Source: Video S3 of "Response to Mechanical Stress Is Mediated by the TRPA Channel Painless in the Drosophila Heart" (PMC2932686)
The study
The authors ask whether the heart of third-instar Drosophila larvae senses mechanical forces, and which genes are involved. The heart is a single-layered linear tube with a beating posterior part; alary muscles attach to it. They film hearts in living larvae through the transparent cuticle, and in semi-dissected preparations.

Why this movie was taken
It is the wild-type control (y,w;CS crossed to the NP1029-Gal4 driver). The larva is awake, not anaesthetised, and stuck by its ventral side to double-faced tape, so it can contract its body muscles and try to crawl but cannot advance. The heart-specific driver expresses membrane-bound GFP in the cardiac tube, so brightness marks the cell membranes of the tube; GFP does not report calcium or voltage here. Single greyscale view, posterior to the right. The larva makes a general body contraction during the recording. The paper also used this movie to follow the heart walls over time along one line. No clock or scale bar; frame interval and scale are not stated.

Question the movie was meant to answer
How does the heart tube beat when the larva is still, and does its beating change in any way when the body moves?

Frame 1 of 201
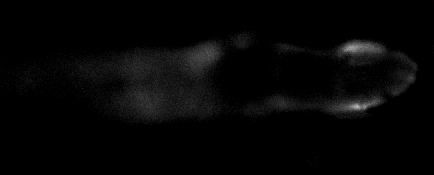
The larval heart is a muscular tube along the dorsal midline, with a single layer of paired cardiomyocytes enclosing a haemolymph-filled lumen. From other work, the beat is myogenic: the cardiomyocytes contract together to narrow the lumen and push haemolymph forward into the aorta, then relax. The tube's own elasticity and the pull of the alary muscles, which tether it to the body wall, help it reopen and refill through the ostia. The same tethering means that body-wall contraction can stretch, squeeze or shift the heart. Because this awake larva can contract but not crawl away, the movie tests whether such mechanical load alters an already running beat.

Membrane GFP outlines the posterior heart as two lateral walls joined at a rounded closed end, with a wide dark lumen between them. This chamber is open, as expected in diastole, but one frame cannot show whether the walls are relaxing, resting or about to contract. The brightest wall stretches, facing each other near the closed end, are probably thicker or more sharply focused muscle, possibly near ostia; they do not indicate activity. Further forward the tube is blurred, probably because it lies deeper, so the posterior walls are the best readout of beating.

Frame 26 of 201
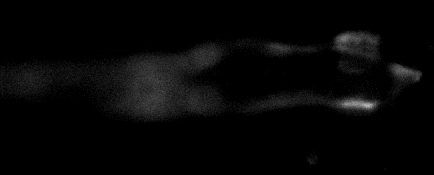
The heart beats regularly while the larva keeps still, with four contractions in this interval at a steady spacing of about seven frames. Each time the posterior chamber narrows to about two thirds of its width, then regains nearly the same width and position. In the wide state shown now, the closed end is drawn backward into a point; as each contraction starts, that end rounds up and moves forward. Cardiomyocyte shortening therefore shrinks the chamber in length as well as width, and elastic recoil with pull from its attachments probably re-stretches it. By this sign, frame 1's wide chamber with a rounded end was just starting a systole.

Every beat runs back to front. The tip rounds first while the walls further forward are still wide, and the tip is pointed again while the middle is still constricted. Brightening of bunched wall then reaches the tube ahead about two frames after the rear, which suits a contraction wave travelling forward into the aorta. The broader, fainter wall patch during filling may be ostial lips opening, or muscle tilting. The lack of sustained displacement makes this an unloaded baseline.

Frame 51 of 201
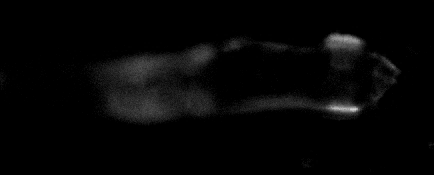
The heart keeps beating, but its resting position shifts, probably because the body wall is starting to move. Three more full contractions occur about seven frames apart, and a fourth is just beginning now: the tip is rounding and has started forward while the middle is still wide. Each beat again starts at the rear, and the rear reopens while the middle is still constricted, so contraction and relaxation still sweep forward.

Comparing filled states only, the closed end and bright wall segments creep forward from beat to beat, while the anterior end of the chamber hardly moves. The posterior heart has therefore shortened along its axis by about a twelfth, without losing width. Just before the present contraction the end was still pointed but more crumpled, as if the backward pull on it had begun to slacken. Beating alone should return the walls to their earlier position, so a body-wall shift carried through the heart's attachments is more likely. The last interval between beats is slightly longer than the others, but there is no pause.

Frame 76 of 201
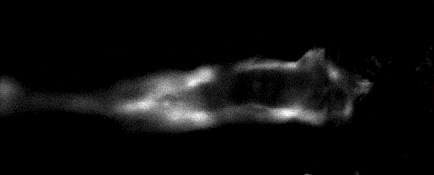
The larva's general body contraction is now loading the heart, and the beat slows as the posterior chamber crumples along its length. Three full contractions occur, but the gap between them stretches from the baseline seven frames to about eight and then twelve, because the second relaxation is held as a long diastole. The third contraction has just ended, and the chamber is reopening now. Contractions remain deep, so the load is so far delaying the beat more than weakening it.

Beneath the beats, the closed end creeps forward and the chamber loses about a sixth of its length, while its front holds nearly still. Near the closed end the smooth walls buckle into outward folds and the tip puckers. This slow, cumulative shortening continues through the long diastole, so it is not cardiac; body-wall shortening, transmitted through the alary muscles and other attachments, fits better.

Further forward, the walls bend and converge, and the narrow tube ahead, probably the aorta, becomes visible. The brighter GFP there probably means the tissue has moved into focus. The bright stretches break up as the walls fold, favouring edge-on membrane over permanently thicker muscle.

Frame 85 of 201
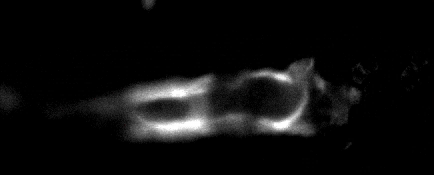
The heart finishes relaxing from its last contraction and then stays open under load, without starting another beat. Front lumen walls that met in a V part within the first two or three frames, the same back-to-front lag that ended earlier beats. After that they hold almost still around a rounded lumen. The rear lumen keeps about the same width while its outline rounds, and neither chamber squeezes again. The wait since the last contraction began now nearly matches the long twelve-frame gap before it, so the slowing beat may be passing into a pause in the relaxed state, perhaps a response to stretch or compression; a merely late next beat is still possible.

The body contraction has not released the heart: its rear folds still edge forward and the tube drifts sideways. The curved wall now closing the rear lumen, with folded tissue behind it, probably marks where the buckled tube bends out of focus. Tilt could explain the slower, later part of the front lumen's opening, since the narrow tube ahead fades as these walls sharpen.

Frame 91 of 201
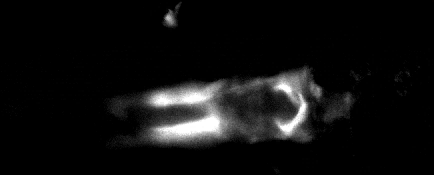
The heart is still being compressed along its length, and now its front end is doing most of the moving. The front segment slides backward, as does a labelled spot beside the heart, while the rear curved wall barely shifts, so the tube between them shortens. Body-wall shortening has probably spread to more anterior segments, pressing the heart against its already crumpled rear.

The front lumen, closed and rounded at first, becomes a channel continuing forward between two faint walls. This supports tilt as a contributor to the slower part of its earlier opening, and makes my identification of the narrow tube ahead as aorta less certain.

Neither region squeezes and refills, although the wait since the last contraction now exceeds even the longest gap before it. The rear lumen's sharp inner outline draws in steadily, but the fainter outer walls stay wide apart, which suits folding or a focus change better than systole. A pause in the relaxed state is therefore likely, though a weak contraction hidden by the folds cannot be excluded.

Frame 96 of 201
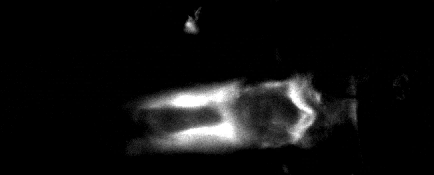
The larva's body contraction still shortens the heart, but the load seems to be moving forward. The spot beside the front segment slides backward fastest, the constriction between the two lumens less, and the rear curved wall least, so the tube between them keeps shortening. The rear wall, which had barely shifted, now creeps backward too. It turns from an inward-hooked curve into a backward-pointing chevron, as if backward pull were returning there. In crawling larvae, contraction waves run from tail to head, so the rearmost segments may be starting to relax while those ahead shorten; backward drift of the whole heart could look similar.

No beat is visible. The front lumen widens slightly and smoothly. The rear wall's inner edges spread after drawing in earlier, a reversal that could be a weak contraction and refill. However, the outer walls again stay wide apart, which favours unfolding or tilt. The heart therefore still appears paused in its relaxed state.

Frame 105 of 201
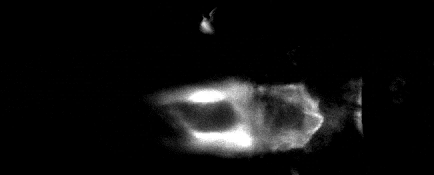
The body contraction seems to be reaching its peak at this level, and the heart is still held open without a visible beat. The spot beside the front segment slides backward quickly, then nearly stops, while the rear tip keeps creeping backward. Pull at the back may therefore be returning as forward shortening runs out, as expected if the body-wall wave is moving headward. The front segment's walls still edge toward the rear, so the tube has not clearly begun to re-lengthen.

The front lumen widens gradually as its inward-bowed wall straightens, and an oblique wall sharpens across its forward side. That wall probably marks the loaded tube bending out of the focal plane, as at the rear earlier, so the forward "channel" was not stable anatomy. The rear chevron spreads into a thin, wrinkled sheet that covers part of the lumen, but the outer walls stay wide apart. This fits unfolding or tilt better than systole, so a relaxed pause remains the likeliest reading.

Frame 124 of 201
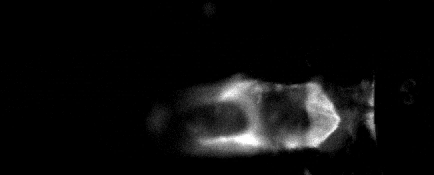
The body contraction is now releasing the rear of the heart, which re-lengthens while still showing no clear beat. The rear tip moves backward, slowly at first and then faster, and outpaces the constriction between the two lumens, so the tube between them extends. The tissue behind the tip moves back too, which points to lengthening body-wall segments pulling on the heart rather than to cardiac relaxation. As tension returns, the wrinkled rear sheet smooths into a taut, pointed end, confirming that its creases came from compression.

The front lumen rounds up behind a curved forward wall, which then fades to leave an open channel again. The spot beside it blurs and drifts sideways as this happens, so the front is probably tilting or changing depth. Its small late narrowing is too weak and too confounded to count as systole. With the rear outer walls still wide apart, a relaxed pause continuing into early unloading remains likeliest; release has not visibly restarted beating.

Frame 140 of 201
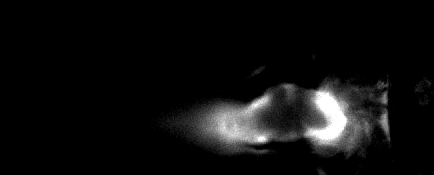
The heart makes its first clear contraction since it fell still, after more than sixty frames held open. Until just before the current frame, its outer walls stay wide apart while the rear tip and the tissue behind it drift slowly backward, so the relaxed pause outlasts early unloading. The walls then abruptly draw together in front of and behind the rear lumen, whose middle still bulges. The tip reverses slightly forward while the tissue behind keeps moving backward, so this part of the heart is probably shortening itself rather than being carried by the body wall. Front and middle narrow within the same frame, so this beat shows no clear wave direction.

The rear sheet compacts into a thick, bright C, and strands remain outside the narrowed walls, probably connective or alary attachments. The brightening fits bunched membrane, though the hazy front suggests some tilt as well. Release of stretch or compression may have let the myogenic beat resume, but refilling and further beats are needed to confirm a restarted rhythm rather than one isolated twitch.

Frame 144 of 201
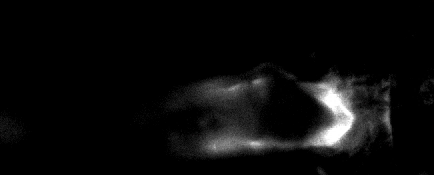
The heart now relaxes and refills, completing a contraction–relaxation cycle and strengthening the case that the previous narrowing was a true systole. The thick rear C springs open into a backward-pointing chevron and the lumen widens, mostly within the first half of the interval. The tip moves back farther than the tissue behind it, so the tube is re-extending itself, probably by elastic recoil with alary muscle pull, on top of the slower release of the body wall.

The front segment lags: its walls are still drawn together in a bright cone as the rear begins to open, then part into two dim walls around a lumen. This offset again suits relaxation travelling forward, as in the baseline beats. The front haze was therefore probably bunched, contracted wall as well as tilt.

A faint labelled patch appears far ahead, so anterior tissue may still be moving. Beating probably resumes during unloading, but one cycle does not yet establish a rhythm.

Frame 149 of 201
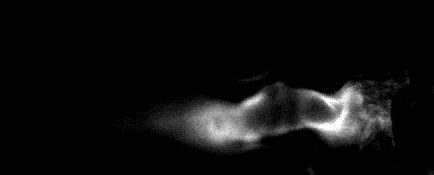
The heart contracts a second time, so its beat has now restarted as repeated cycles rather than one isolated twitch. The refilled chamber first stays wide in a brief diastole. Then the front wall peels inward as the rear tip rounds and edges forward, and within another frame the whole tube narrows sharply. Tissue just behind the heart barely moves, so the cardiomyocytes are shortening themselves rather than being carried by the body wall. This beat is cleaner evidence of systole than the previous one.

Front and rear begin together at this sampling, so it shows no wave direction. The front walls bunch into a bright cone, while a thin strand stays near the wall's former position, probably attached connective or alary tissue. The middle again bulges, perhaps held out by tethers or by trapped haemolymph.

This contraction starts about eight frames after the previous one, slightly slower than the seven-frame baseline, so the beat returns at first a little below its resting rate. The last contraction before the pause began 67 frames before the restart, so about eight baseline beats were missing.

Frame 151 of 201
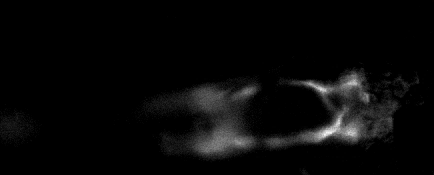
The heart relaxes and refills again, so the resumed beats now include two complete contraction–relaxation cycles. The middle and rear reopen first: their walls spread, and the pinched lumen becomes one wide oval while the front walls are still bunched in a hazy cone. One frame later, that cone splits into two dim walls around an open lumen. This back-to-front lag repeats the previous cycle, strengthening the case for relaxation travelling forward.

The front wall springs outward as the strand beside it fades, consistent with a tether drawing the wall back to its resting position, though a focus change could also hide it. The rear tip barely moves while the tissue behind drifts slightly backward, so this widening is mainly cardiac recoil rather than body-wall release.

As the heart reopens, brightening moves headward from the front segment to the patch far ahead over about two frames. Contracted wall brightens in this heart, so contraction is probably passing into the anterior tube at the same phase as in the previous cycle, though a focus shift may contribute.

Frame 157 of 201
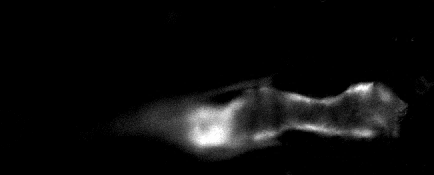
The heart contracts a third time, about eight frames after the previous onset, so its restart now looks like a rhythm. After relaxing, the chamber stays wide in a brief diastole while the rear chevron spreads and its folds largely open out. Cells behind it keep drifting backward, so slow body-wall release is probably still unfolding the heart. The front walls then move inward, leaving the thin strand outside, and the whole tube narrows within about two frames.

This systole constricts the middle, which bulged in the previous two. That bulge was therefore probably residual load or folding rather than a fixed tether, and the chamber is returning toward its baseline way of contracting. By the end, the rear widens slightly and its tip extends backward while the middle tightens further and the front stays bunched. Relaxation seems to begin at the back, as in baseline beats. The distant patch fades headward during the preceding diastole, before this systole, so it belongs to the previous beat's forward wave.

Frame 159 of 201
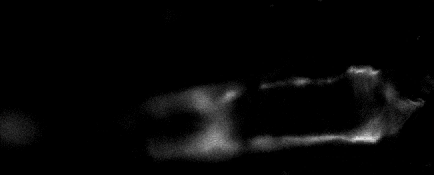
The heart completes a third contraction-relaxation cycle since restarting, and the whole tube reopens within about two frames. The rear does most of its recoil in the first frame: the tip shoots backward into a point and the squeezed middle widens, while the front has only a narrow slit of lumen. The slit then extends forward as the front walls part, repeating the back-to-front lag of relaxation. The pointed end and nearly straight walls resemble the filled state before the body moved, so elastic recoil and attachment pull seem largely restored.

As the bunched front wall thins, it leaves an X-shaped bridge of labelled tissue across the constriction between the two lumens. It persists while both sides open, so it is probably a distinct structure, perhaps valve cells or inward-folded ostial lips, though overlapping out-of-focus wall could look similar.

The patch far ahead reappears as the front reopens, a third recurrence that again suits contraction arriving in the anterior tube.

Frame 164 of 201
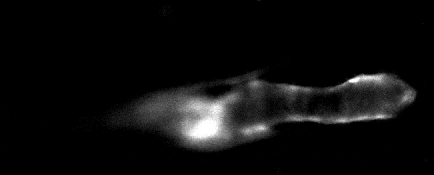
The heart contracts a fourth time since restarting, seven to eight frames after the previous onset, so the myogenic rhythm now holds over several beats and the interval is shortening slightly toward baseline. In diastole the filled chamber keeps its width while the pointed tip still creeps backward, probably as the last of the body load comes off.

Systole starts at the rear: the tip rounds and the walls behind the middle begin to draw in while the front lumen is still open. Within the next frame the whole tube narrows and shortens. The rear then nearly stops, but the front lumen keeps closing. This is the clearest sign since the restart of contraction travelling forward, which the second restarted beat did not resolve, and it restores the back-to-front order of the baseline beats.

The bridge between the lumens persists and brightens as tissue packs around it, strengthening the case for a real structure, perhaps valve cells; its closure cannot be judged here. The front wall pulls away from the thin strand, leaving a gap that suits a tether. Faint cross-bands are probably wall membrane bunched by shortening.

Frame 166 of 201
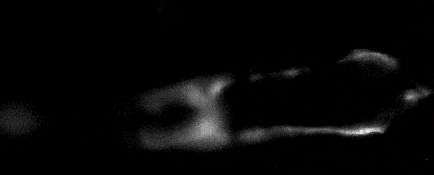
The heart relaxes and refills for the fourth time since restarting, and this cycle resolves the forward sweep best. The rear springs open first: its tip shoots back into a point while the middle is still pinched and the front still bunched. One frame later the middle is wide and the front walls part around a lumen. The cross-bands vanish as the tube re-lengthens, supporting bunched wall membrane as their cause.

Ahead of the front segment, a faint smear reaches forward as the rear opens, then gives way to a separate patch farther ahead as the front opens. Since contracted wall brightens in this heart, the patch is probably anterior tube contracting as the wave arrives, though a focus shift remains possible.

The gap beside the strand closes as the front wall swings back out, consistent with a tether. The X-shaped bridge persists between two open lumens, again suggesting valve cells or ostial lips.

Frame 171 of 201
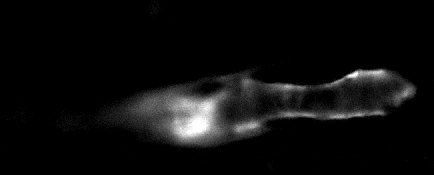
The heart contracts a fifth time since restarting, again about seven frames after the previous onset. Diastole now holds the chamber at nearly constant width and length, with the tip no longer creeping backward, so the body load seems essentially spent at this level.

Systole again runs back to front. The tip rounds and the rear and middle walls draw in while the front lumen is still open, though shrinking; the rear then nearly stops as the front lumen collapses and its walls bunch. Haze next extends ahead as a thin tail.

During the preceding diastole, the distant patch faded while its trailing edge moved steadily headward, behind the already relaxed heart. That favours the previous contraction wave passing along the anterior tube, although focus change is still possible.

The bridge stays put and brightens as wall packs around it, while a gap opens between the wall there and the outer strand, as expected of a tether. Cross-bands return with shortening, supporting bunched wall membrane.

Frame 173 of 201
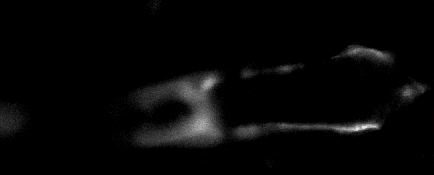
The heart relaxes and refills for the fifth time since restarting, so contraction and recoil now alternate reliably with the body load essentially gone. The tip springs backward mostly in the first frame, while the rear and middle walls spread over both frames. The front lumen opens later, from a narrow slit into a rounded space, preserving the back-to-front lag. The wall's return closes the gap beside the strand, and the cross-bands fade as the tube re-lengthens.

As the front reopens, the faint tail ahead separates into a patch farther headward, leaving dark tissue behind it. This repeats the fourth cycle's sequence and again suits contraction moving up the anterior tube, although focus change remains possible.

The bridge thins but still reaches both walls between two open lumens. If it is a valve, closure during filling could limit backflow; its blur means it could instead lie above or below the lumen.

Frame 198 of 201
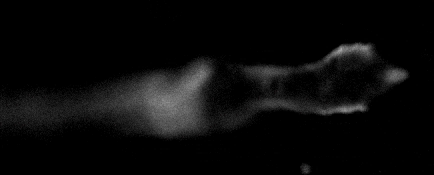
The heart keeps its restarted rhythm to the end of this interval, with four more contractions and no new pause. They come about six and a half frames apart, so the interval has shortened from about eight frames just after the restart to slightly less than the seven-frame baseline. The filled chamber returns between beats to nearly its earlier width and length, so elastic recoil and attachment pull are still re-stretching it.

The back-to-front order also persists. In these beats the tip is pointed and the rear widening while the middle stays pinched and the front bunched, and haze extends far ahead, continuous with the front segment. The brightening reaches the far anterior tube about two frames after the rear, which strengthens the case for contraction moving along it.

The whole heart shifts slightly sideways, then forward, without crumpling, as a labelled spot beside it also drifts, so the body is not perfectly still. Small displacement alone does not interrupt beating; sustained deformation is a better candidate trigger for the earlier pause. The larval heart has no direct neural pacing (PMC4758921), so a circulating signal released during body contraction is a likelier alternative than a cardiac nerve. The front segment and its bridge blur, probably through depth change, so the valve idea remains untested.

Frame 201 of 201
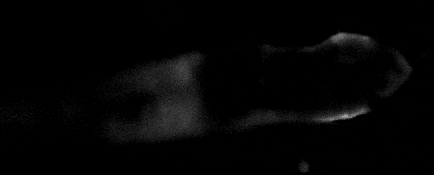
The heart relaxes, refills and ends the recording as its next systole begins, still in its restarted rhythm. Recoil is fast: within one frame the pinched middle springs wide, the cross-bands vanish and the front walls part around a small lumen. The chamber then stays wide in a brief diastole with the tip pointed. In the last frame the compact tip spreads into a curved end and edges forward while the middle is still wide, the same rear-first sign that opened earlier contractions, and it falls when the next beat is due. The rear was already opening while the front was bunched, so relaxation again runs forward. The haze ahead dims last, as expected if contraction has passed up the anterior tube.

The blurred bridge still spans the tube between two open lumens. From other work, the larval valve between heart and aorta seals in diastole and opens in systole (PMC11925464), so a bridge across the refilled tube suits a closed valve, though blur leaves its identity open.

Overall, this control heart beats steadily at rest, slows and then stops in a relaxed state during strong body deformation, and resumes during unloading. That timing fits mechanical sensing, but one wild-type episode cannot separate it from a circulating inhibitory signal; imposed stretch or sensor mutants would be needed.

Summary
The larval heart is a myogenic tube: its cardiomyocytes shorten to empty the lumen, then elastic recoil and attachment pull reopen it. In the still larva it contracts every seven frames or so, with contraction and relaxation travelling from back to front. From about frame 30 the closed end creeps forward as the body wall begins to move, and by frame 76 the tethered heart is crumpled along its length. Beating slows during this onset: contractions start near frames 52, 60 and 72, the last after a long held diastole. The heart then stays relaxed until frame 139, with no systole in any frame, while compression peaks around frame 105 and eases by 124. Contraction restarts at frame 139, at first every eight frames, and the interval shortens to about six and a half by the end, slightly less than at rest. By about frame 171 the chamber has nearly regained its resting length. Frames 1 and 201 look alike, wide with a rounded closed end, because both catch the start of a systole.

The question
The movie answers this largely. At rest the heart beats regularly, about once every 7.1 frames (frames 1–51). With body movement the beat changes: intervals lengthen to about 8 and then 12 frames, and contractions cease from the one begun at frame 72 until the one begun at 139, a gap of more than nine resting intervals. The outer walls stay apart throughout (frames 85–138), so the arrest is in diastole. Weak contractions hidden by folding or tilt remain possible. Direct mechanical obstruction is unlikely: the heart still contracts deeply at frames 60 and 72 while deformed, and in the companion movie with pain silenced in the heart a similarly crumpled tube keeps contracting, though more slowly than at rest. That points to cardiac mechanical sensing involving pain. The larval heart has no direct neural pacing (PMC4758921), but this single episode cannot exclude a circulating signal as well.

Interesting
1. The arrest is approached and left gradually: intervals lengthen before it (7, 8, 12 frames) and shorten after it (8.4 to about 6.5). Beating also resumes before the tube regains its length, so shortening alone does not prevent contraction. The timing is secure; a deformation threshold, unloading or decaying inhibition might explain it. Graded, imposed compression and release in semi-dissected hearts could test this.

2. Contraction and relaxation run from back to front in every baseline beat and again from frame 162, and brightening reaches the far anterior tube about two frames after the rear. The first two restarted beats (frames 139 and 147) show no such order within the heart. I am confident of the sequence, less so that the anterior brightening is contraction alone, because focus shifts too. Fast calcium imaging along the whole tube could map a posterior pacemaker and whether it is reset by the pause.

3. An X-shaped bridge persists between the two lumens (frames 155–173, blurred at 201). The larval heart has one pair of valve cells between aorta and ventricle (PMC13156796), which seal the lumen in diastole (PMC11925464). The bridge spans the refilled tube, as such a valve should, which would make the front segment aorta. This remains tentative because overlapping wall or ostial lips are possible. Confocal sections with valve markers, plus tracking haemolymph particles, would test it.

